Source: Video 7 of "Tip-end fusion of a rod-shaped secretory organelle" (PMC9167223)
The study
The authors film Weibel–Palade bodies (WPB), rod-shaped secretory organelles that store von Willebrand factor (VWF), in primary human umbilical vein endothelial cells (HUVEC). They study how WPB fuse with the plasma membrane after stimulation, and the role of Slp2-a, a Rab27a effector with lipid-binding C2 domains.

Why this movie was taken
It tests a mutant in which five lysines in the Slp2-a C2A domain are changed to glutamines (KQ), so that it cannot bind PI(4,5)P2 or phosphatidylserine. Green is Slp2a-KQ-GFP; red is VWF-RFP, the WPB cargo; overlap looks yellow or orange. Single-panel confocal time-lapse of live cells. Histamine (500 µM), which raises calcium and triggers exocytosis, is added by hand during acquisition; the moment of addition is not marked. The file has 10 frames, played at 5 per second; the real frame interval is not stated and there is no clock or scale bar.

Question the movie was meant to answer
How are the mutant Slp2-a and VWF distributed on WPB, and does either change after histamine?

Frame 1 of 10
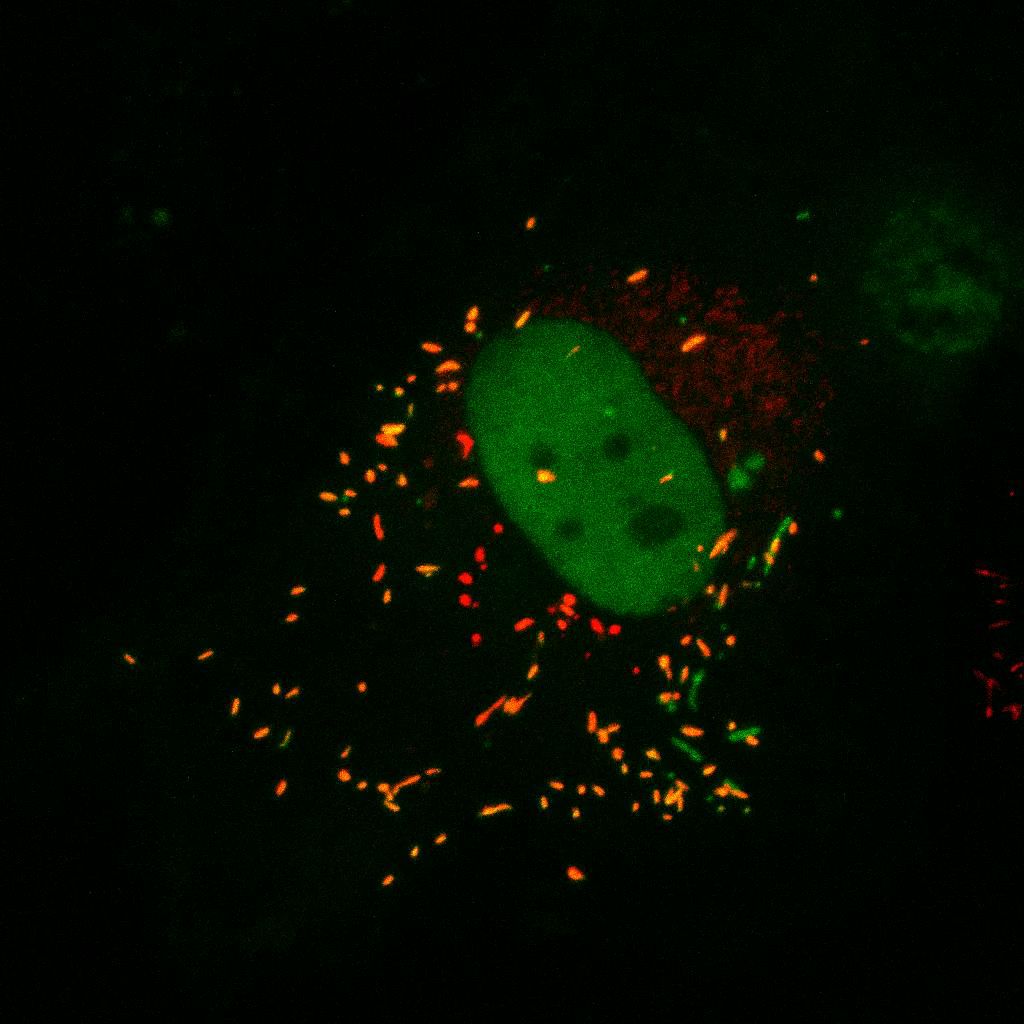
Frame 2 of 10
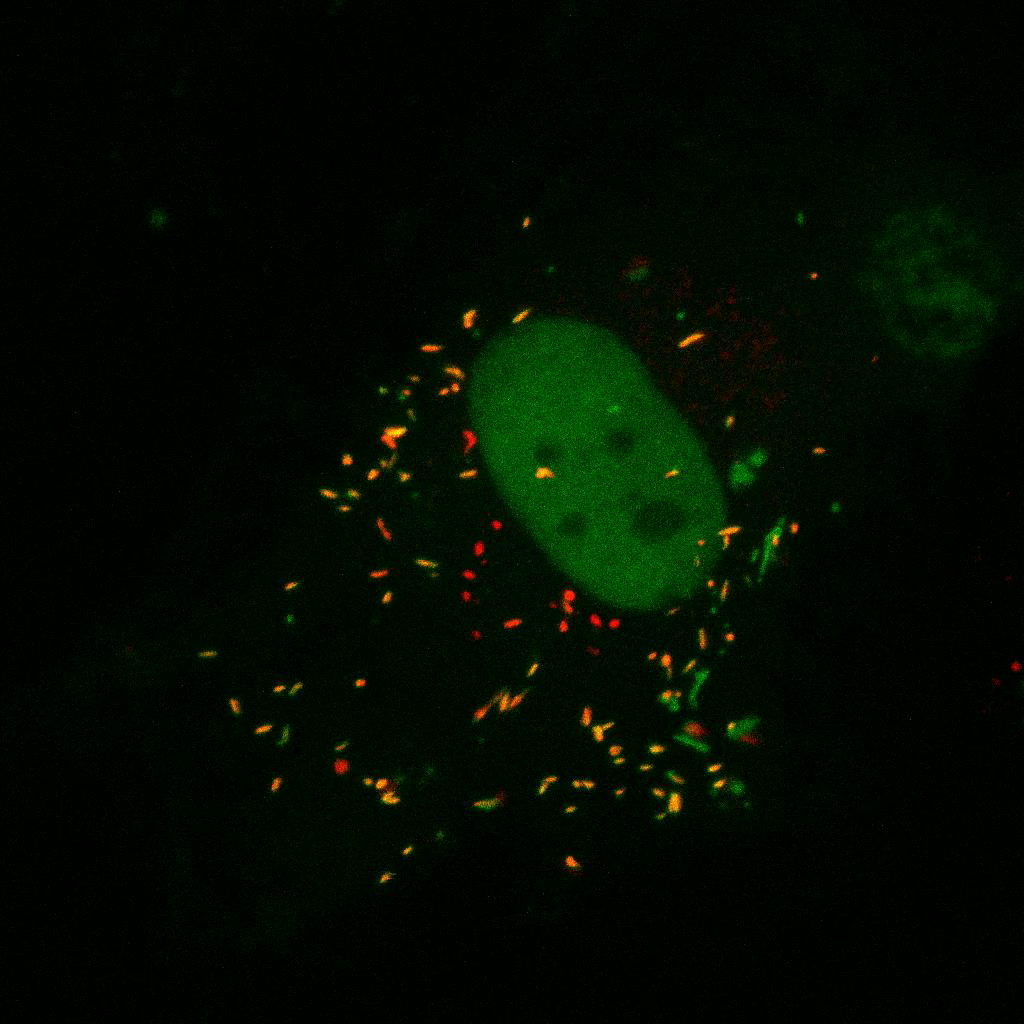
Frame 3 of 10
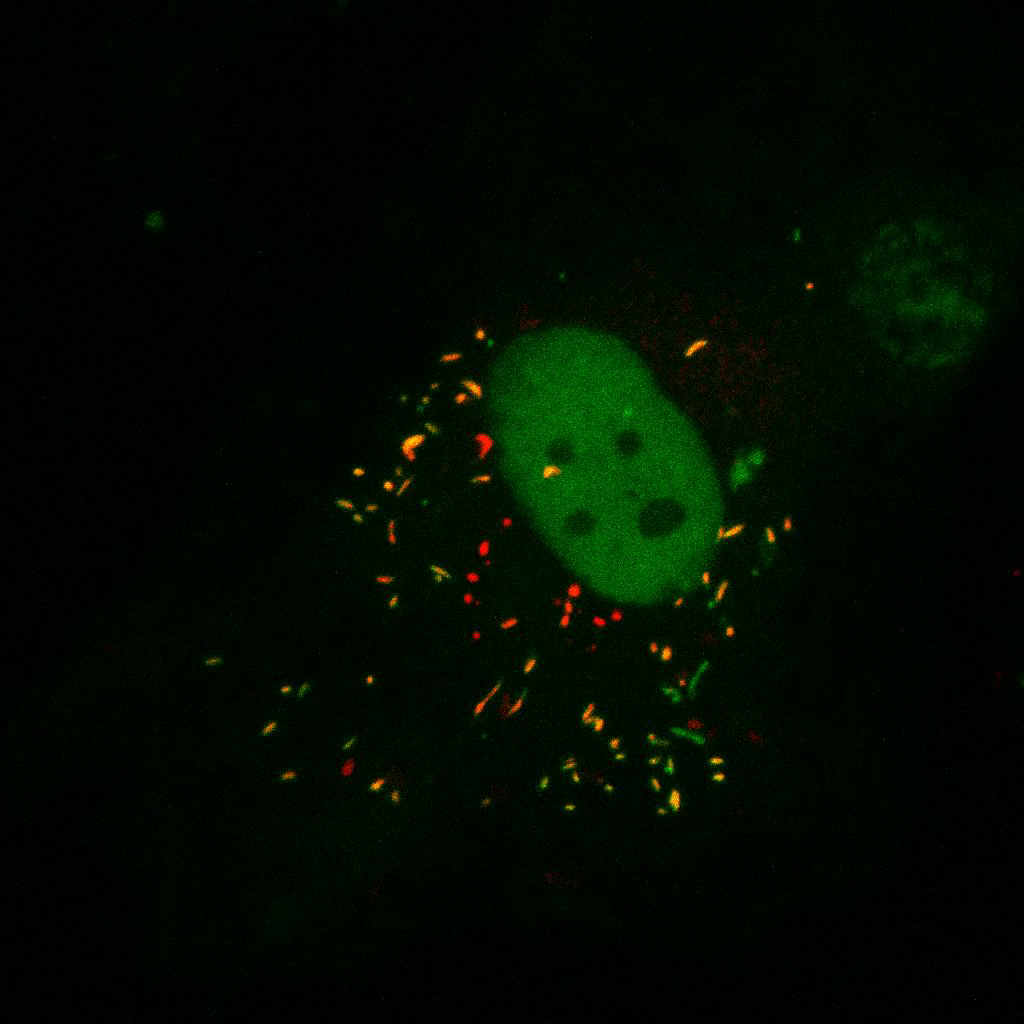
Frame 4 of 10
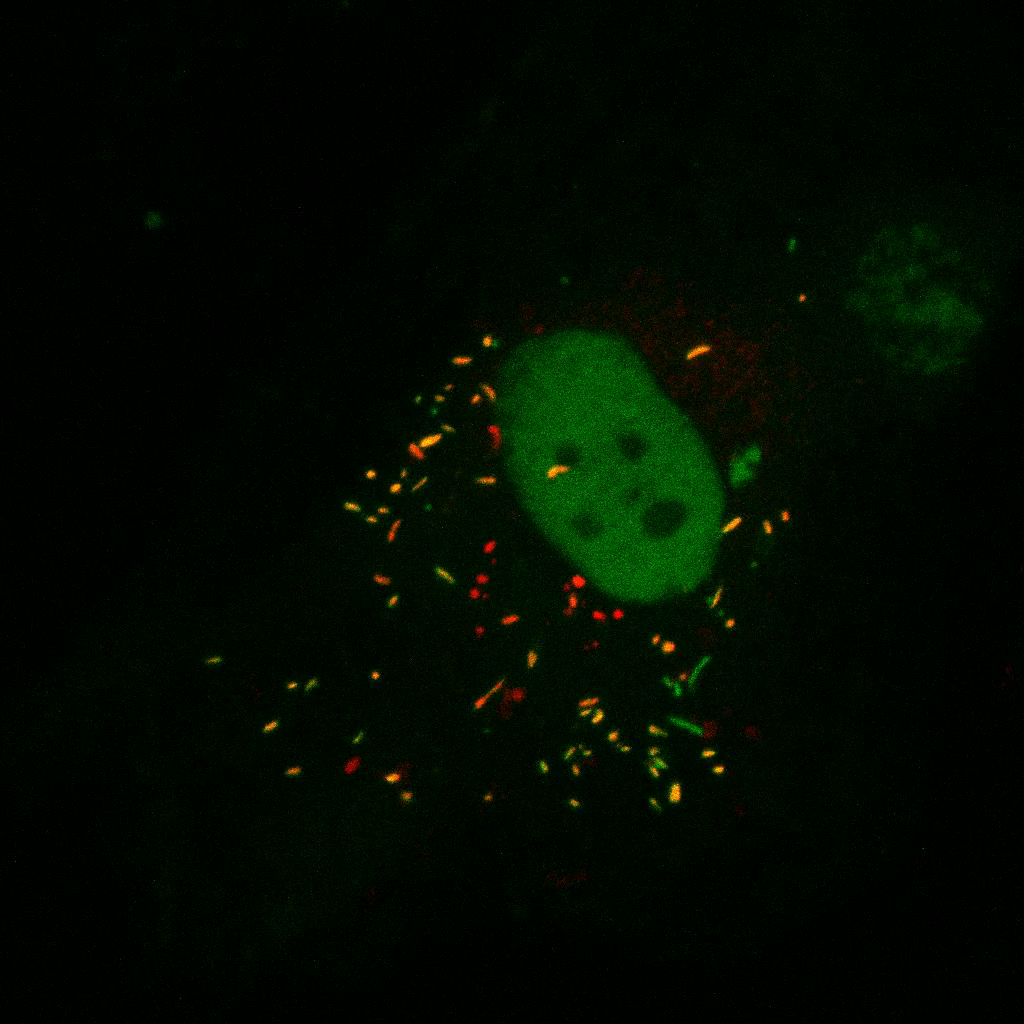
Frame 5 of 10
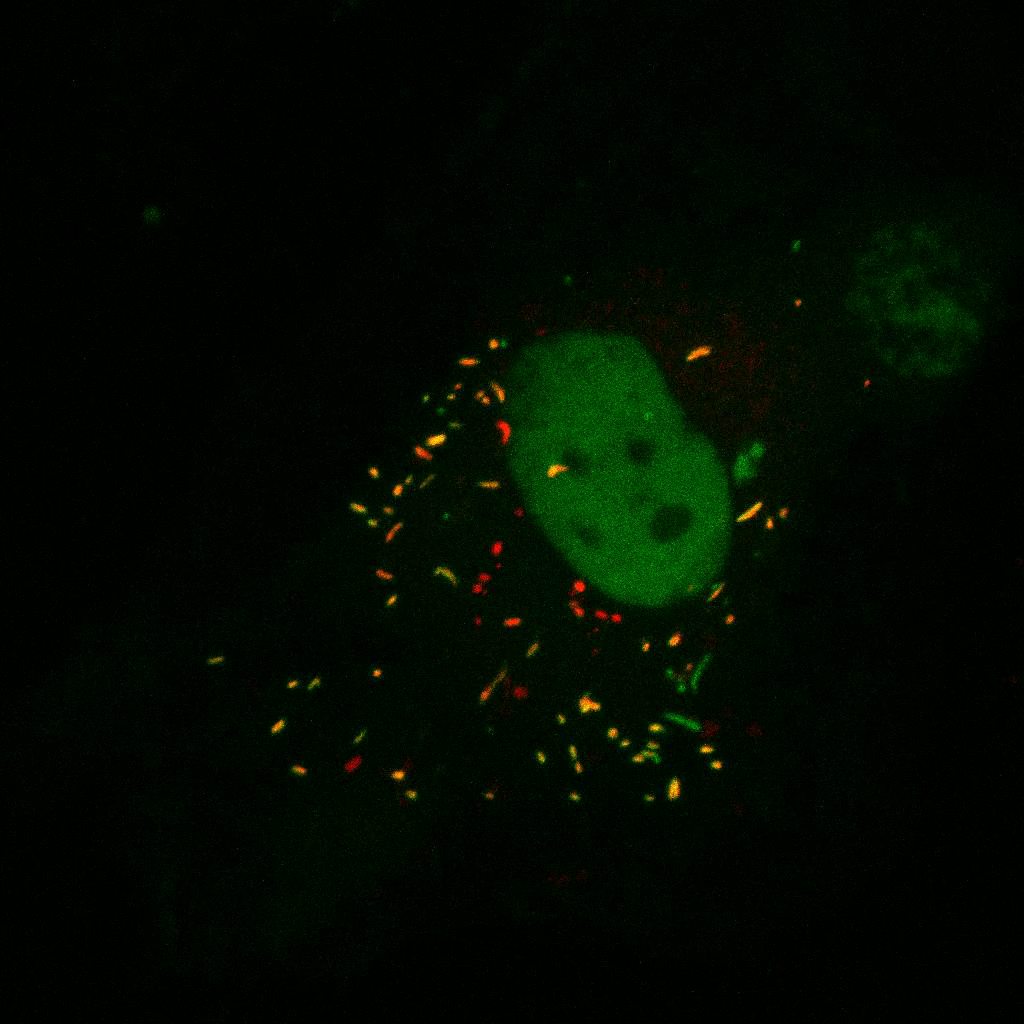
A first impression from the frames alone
Neighbouring organelles swell together into mutant and VWF patches, suggesting clustered or compound fusion. Seen: in frame 2 several adjacent mutant-bearing structures in one small area are swollen and diffuse, with VWF patches touching them. By frames 3 and 4 the swollen mutant is mostly gone, leaving thin mutant rods and faint VWF. Established: multigranular WPB exocytosis through shared secretory pods has been described in endothelial cells. Inference: local fusion of several WPB, possibly with one another, could give this grouping and a swollen membrane that briefly keeps a mutant unable to bind plasma-membrane lipids. Independent fusions in a WPB-dense area or a transient focus change could look the same.

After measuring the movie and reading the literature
Neighbouring storage organelles empty together; merging not shown
In one endothelial cell given histamine, three neighbouring sites of clot-protein storage organelles broaden or blur and then fade, but similar losses occur across the cell and nothing shows that the organelles merged with each other.

What cannot be tested comes first: there is no fluid tracer, z-stack or clock, so neither pore opening nor the order of events can be seen. All counts come from one cell.

Weibel-Palade bodies are rods that round up when they fuse with the plasma membrane and release VWF. The first reader saw neighbouring mutant-bearing organelles swell together in frame 2 and proposed that they fused with each other.

A change is there. At three lower-right sites, organelles compact in frame 1 are broader or hazy in frame 2 and mostly gone by frame 3. At the rightmost, green goes 59.7k, 51.6k, 10.9k and red 40.1k, 24.9k, 6.9k. Its rod is 11.5 px wide in frame 2 against 7.5-8 px in two control rods, but the frame-1 profile is contaminated and reads no narrower, and two other size measures rose in controls as well. Swelling here is therefore judged mainly by eye. The thin rods left later were thin from the start.

The change is not a local burst. Loss by frame 3 is 14 of 36 objects in the lower right and 49 of 113 elsewhere. Below the nucleus, the 15 of 81 objects altered in frame 2 form 4 pairs within 40 px, where 4.4 are expected. Evidence on the other side: whole-cell tests found aggregated losses (20 pairs against 8.6, p=0.002), by frame 3 there is a trend within 25 px (p=0.09), and a planted clump reached only p=0.086. I attribute the whole-cell result to regional differences, since the frame 1-3 excess vanishes below the nucleus, but this is not fully tested.

No merging is seen. At the one site measured cleanly, the VWF-negative rod gains no red (0.098 before and after). This is weak, since VWF is immobile inside rounded post-fusion WPB.

One isolated WPB in the DN-mutant movie passes from rod to haze to VWF patch without green, so in that case neither neighbours nor the KQ mutation were needed. That is 1 of 3 movies inspected.

The best reading is several separate fusions within one coarse interval, about 0.7; cumulative fusion at touching pairs remains possible. The paper reports abundant KQ fusions, unquantified, and Fig. 7 does not show this group. Swelling and cumulative fusion in HUVEC are already published in PMC4169479, which leaves little that is new.

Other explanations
1. Compound fusion or secretory pod (about 0.08). For: touching organelles change in the same interval at A and C. Against: at A, 1 of 1 site measured cleanly, the VWF-negative rod gains no red (0.098 before and after); red- and green-dominant areas have separate centroids (746.5,737.1 and 742.0,727.2). C could not be used (0.214 -> 0.142, overlapping WPB in frame 1). VWF is immobile in rounded post-fusion WPB, so absence of red mixing is weak evidence.

2. Cumulative fusion onto an already fused WPB (about 0.12). For: touching pairs; whole-cell aggregation of losses; known in HUVEC, with 10% of fusing WPB touching another in control. Against: no redistribution seen, and no pair excess in frame 2 below the nucleus. Sampling is too coarse to exclude it.

3. Focus change or movement as the whole cause (about 0.10). For: nucleus area 53,171 -> 49,149 px from frame 1 to 3 and its centre moves; red objects at the right edge vanish. Either could also explain some regional aggregation. Against: nearby rods stay sharp in frame 2 (7.5-8.5 px) and VWF patches persist to frame 10.

4. Bleaching or saturation. Red is saturated in 2362 px of frame 1, so red losses are distorted. Nuclear green is stable (76.4, 71.5, 78.2), so bleaching does not explain the green losses.

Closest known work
Nearest: PMC4169479 (opened at passages). Same: rod-to-spheroid collapse with more than 2-fold surface swelling in HUVEC, and cumulative fusion of a second WPB with CD63 redistribution and then dispersal. Differs: CD63, P-selectin, Rab27A and VWF reporters and a fluid tracer; no Slp2-a. What is left as new here is only that a lipid-binding-deficient Slp2-a labels such events in one cell, which is minor.

PMC5558267 (opened at passages). Same: touching and cumulative WPB fusions (10% in control), discussion of secretory pods, and close exit sites without cumulative fusion. Differs: EM and pH or treatment manipulations.

PMC9167223 (source, opened). Same movie; compound and cumulative fusion only as background.

Valentijn et al. 2010, Blood: not opened, seen only as cited in a check (multigranular exocytosis). PMC3843139: abstract only.

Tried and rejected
- Masked second-moment width and half-maximum area rose in control rods too, so neither supports swelling.
- Line profile of A: frame 1 is contaminated by a touching WPB, so no before/after change can be claimed.
- Whole-cell matching gave apparent clustering (20 pairs vs 8.6, p=0.002). I think different loss rates between cell regions cause it, because the frame 1-3 excess is gone below the nucleus, but frames 1-2 were not rerun there with the same method.
- Planted-clump control only p=0.086, so weak clustering is not excluded.
- Red/green at C (0.214 -> 0.142) was not used, as overlap contaminates frame 1.

